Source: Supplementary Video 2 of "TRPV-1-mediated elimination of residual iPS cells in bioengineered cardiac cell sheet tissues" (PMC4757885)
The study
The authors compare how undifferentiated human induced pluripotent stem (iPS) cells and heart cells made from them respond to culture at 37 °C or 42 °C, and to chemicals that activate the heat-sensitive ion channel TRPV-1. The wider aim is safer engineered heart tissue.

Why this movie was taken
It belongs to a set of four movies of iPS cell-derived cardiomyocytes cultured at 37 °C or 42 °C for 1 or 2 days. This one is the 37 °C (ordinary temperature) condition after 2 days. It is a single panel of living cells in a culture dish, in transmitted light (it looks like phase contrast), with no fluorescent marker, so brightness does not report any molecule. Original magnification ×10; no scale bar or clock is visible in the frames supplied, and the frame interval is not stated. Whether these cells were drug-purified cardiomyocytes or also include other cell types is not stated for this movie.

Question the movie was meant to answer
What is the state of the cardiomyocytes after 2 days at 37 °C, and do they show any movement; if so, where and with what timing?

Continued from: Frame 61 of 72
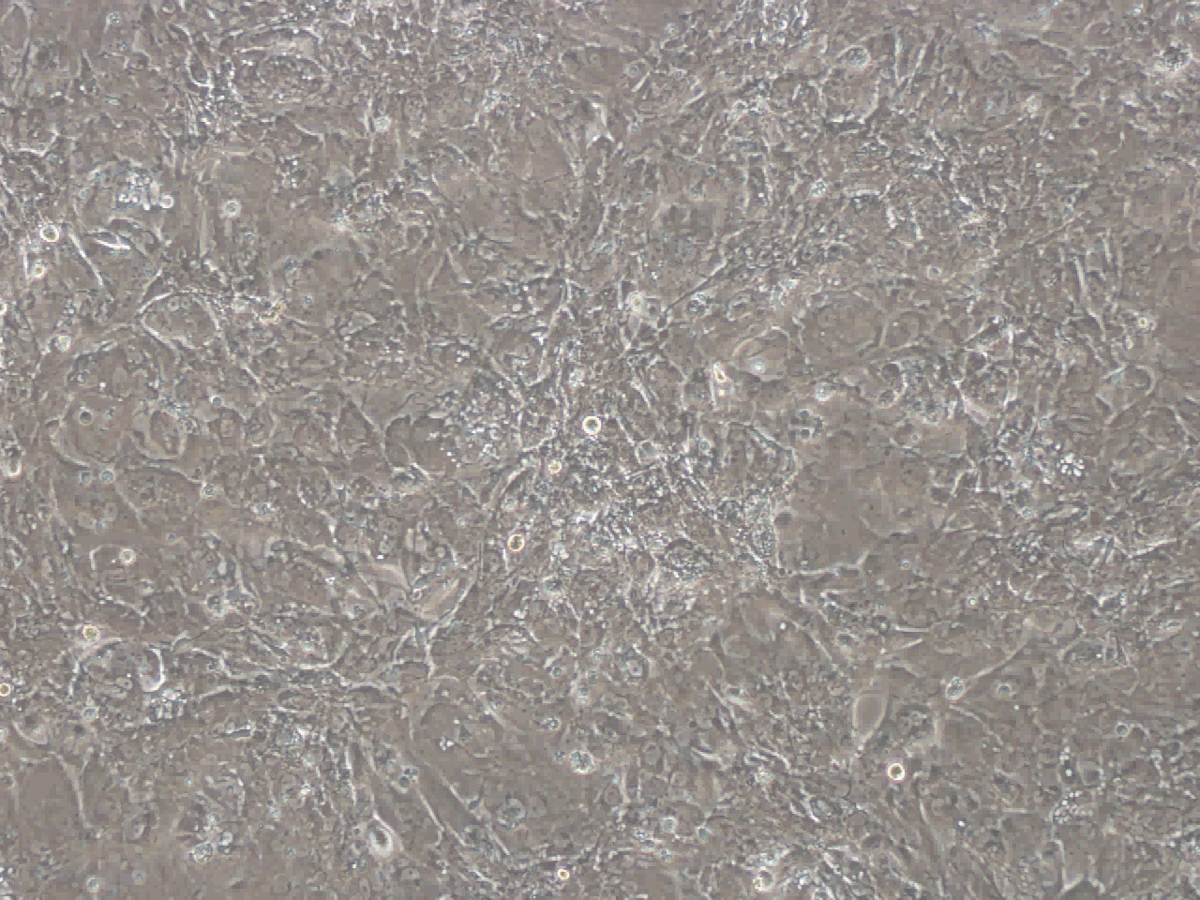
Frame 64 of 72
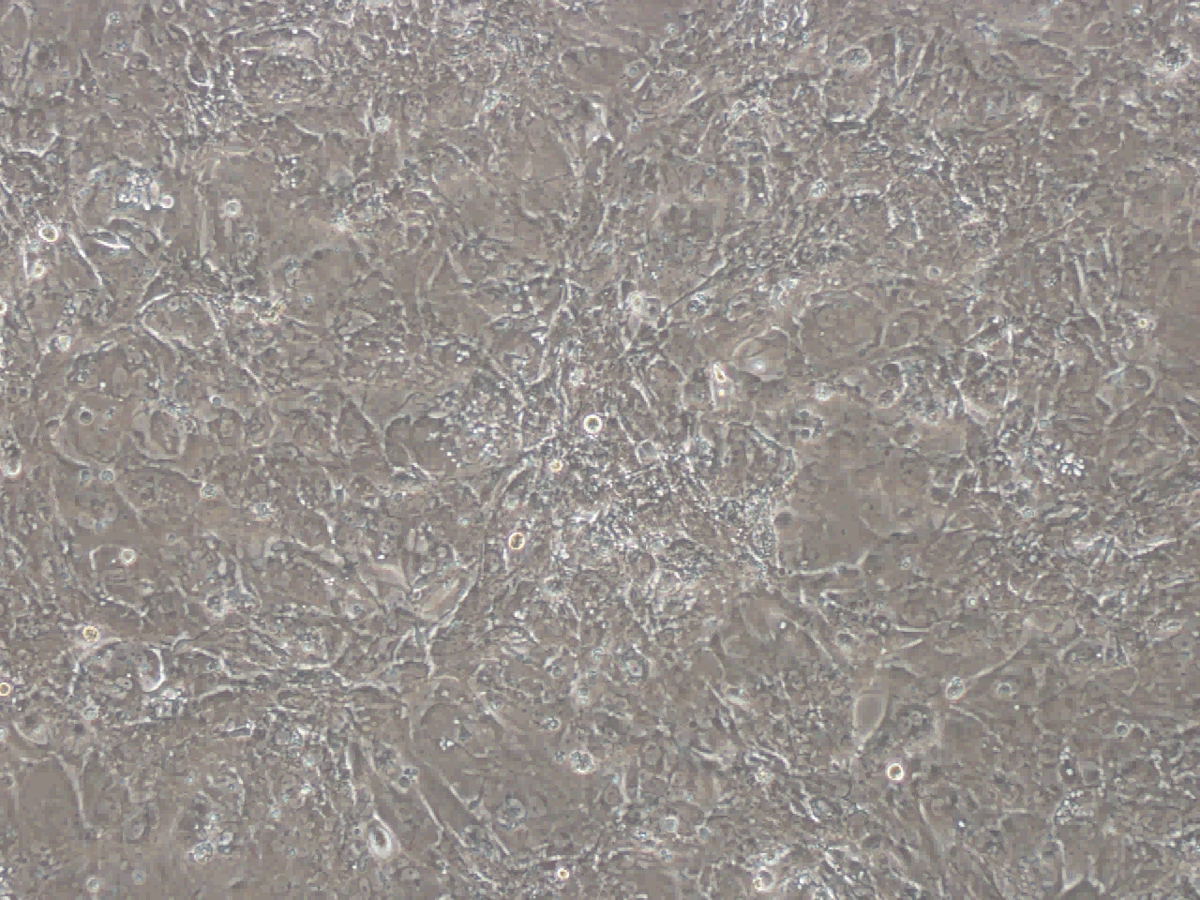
The heart cells finish relaxing from the fourth beat. The patch's three bright rounded cells continue back toward the smooth oval cell through frames 62 and 63, and by frame 64 they and the surrounding granules are essentially in their resting arrangement. The return had begun before this interval, so what is seen here is the slower second part of relaxation.

That slow tail fits removal of the last cytosolic calcium and gradual recoil of stretched neighbours and matrix, though video redraw may smear it over an extra frame. Distant granular areas and rounded cells complete their return over the same frames and then stop, so the whole sheet goes back to rest together.

This is the fourth complete cycle of shortening and relaxation. Each has lasted about five or six frames from first movement to near-complete recovery, with a longer still period before the next. Across the sheet the cells remain attached and none has newly rounded up. The loose cell lying over the oval cell keeps moving in its original direction and does not return with the patch.

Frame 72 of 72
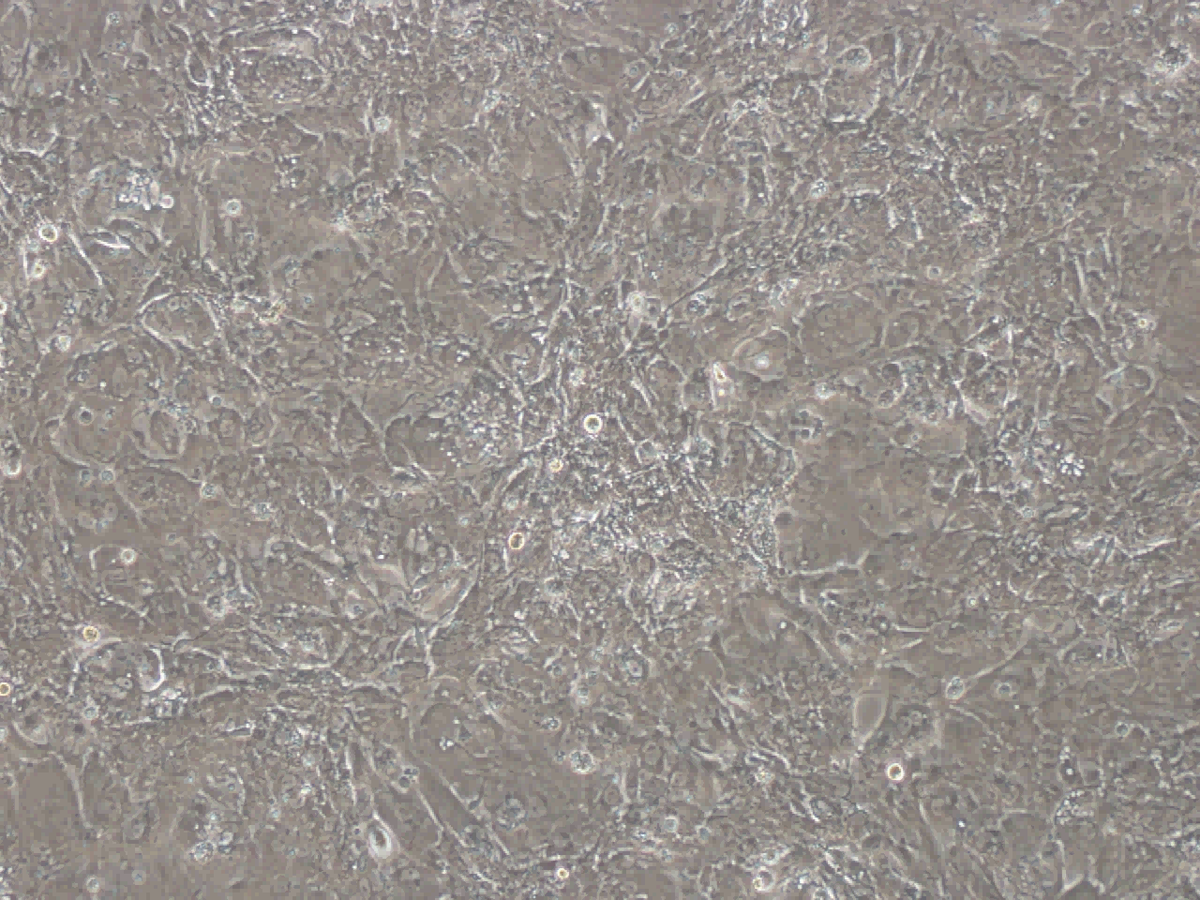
The heart cells rest to the end of the movie, and no fifth beat begins. The central patch, its bright rounded cells and the granular areas elsewhere keep their relaxed positions from frame 65 to 72. At the established spacing of about fifteen and a half frames the next stroke would be due near frame 74, so this quiet ending is part of the rhythm and not a failure to beat. Cytosolic calcium is presumably low while the membrane drifts toward threshold.

The cell lying over the smooth oval cell and the one beside the large flat cell continue their slow, one-way travel during this rest. Their changing outlines come from passing over other cells and do not announce a contraction.

Overall, the sheet at 37 °C stays spread and attached and beats four times, with strokes beginning near frames 12, 27, 43 and 58. Granular cells over much of the field shorten and relax within the same frames in every beat, which makes electrical coupling across the sheet probable, while broad smooth cells between them stay still.

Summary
Human iPS cell-derived heart cells form an attached, nearly confluent sheet that beats four times in this movie, with strokes beginning near frames 12, 27, 43 and 58. Each time, granular cells shorten within one or two frames, hold for about two, return to the same place by about frames 16, 31, 49 and 64, and then lie still. In such cells generally, L-type calcium entry and sodium-calcium exchange are needed for spontaneous beating and the pacemaker current tunes its rate (PMC6042741); calcium makes the sarcomeres shorten, and its removal lets them relax.

The central granular patch moves most. Its sides draw together, its bright rounded cells are carried about an eighth of their own diameter, and its margin beside the large flat cell about a fifth. Granular areas far away move in the same frames but in their own directions. The broad smooth oval and flat cells barely move.

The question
Yes, for movement and timing. After two days at 37 °C most cells remain spread and attached, with only scattered rounded cells that may be dead (frames 1–72), and the cardiomyocytes beat regularly. Strokes come 15.4 to 15.8 frames apart, with full movement near frames 13–14, 28–29, 44–45 and 60. At the peak somewhat under half to about half of the field moves measurably, and the pattern is almost identical in all four beats. All regions start within one frame, so coupling is probable, but conduction is not measured. The video's own redraw every fifteen frames is close to the beat interval, but it cannot produce local, opposed movements that start before it and reverse.

A rate in beats per minute, force, viability and cell identity are not shown. The next stroke would fall just after the movie ends. Two rounded cells near the oval and flat cells travel steadily one way, even during rests; they are probably loose and not part of the beat.

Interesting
First, groups with still cells between them beat together. Gap junctions, perhaps through thin muscle or electrically linked non-muscle cells, could join them. Conduction in other iPS cardiomyocyte sheets is about 9–11 cm/s (PMC7844414), which would cross a millimetre in roughly ten milliseconds. I am fairly confident of the synchrony, less of the route; voltage imaging and a gap-junction blocker would test it.

Second, broad smooth cells stay still beside shortening neighbours. They could be non-muscle cells that anchor the sheet and limit its shortening, or flattened cardiomyocytes. Confidence is low; troponin T and vimentin staining, with traction measurement, would separate these.

Third, the rosette-like group of bright granules far from the patch persists and does not move with the beat. It might be lipid droplets, vacuoles or debris in a quiescent or non-muscle cell. The stillness is clear, its nature a guess; lipid and lysosome dyes plus a caspase marker would help.

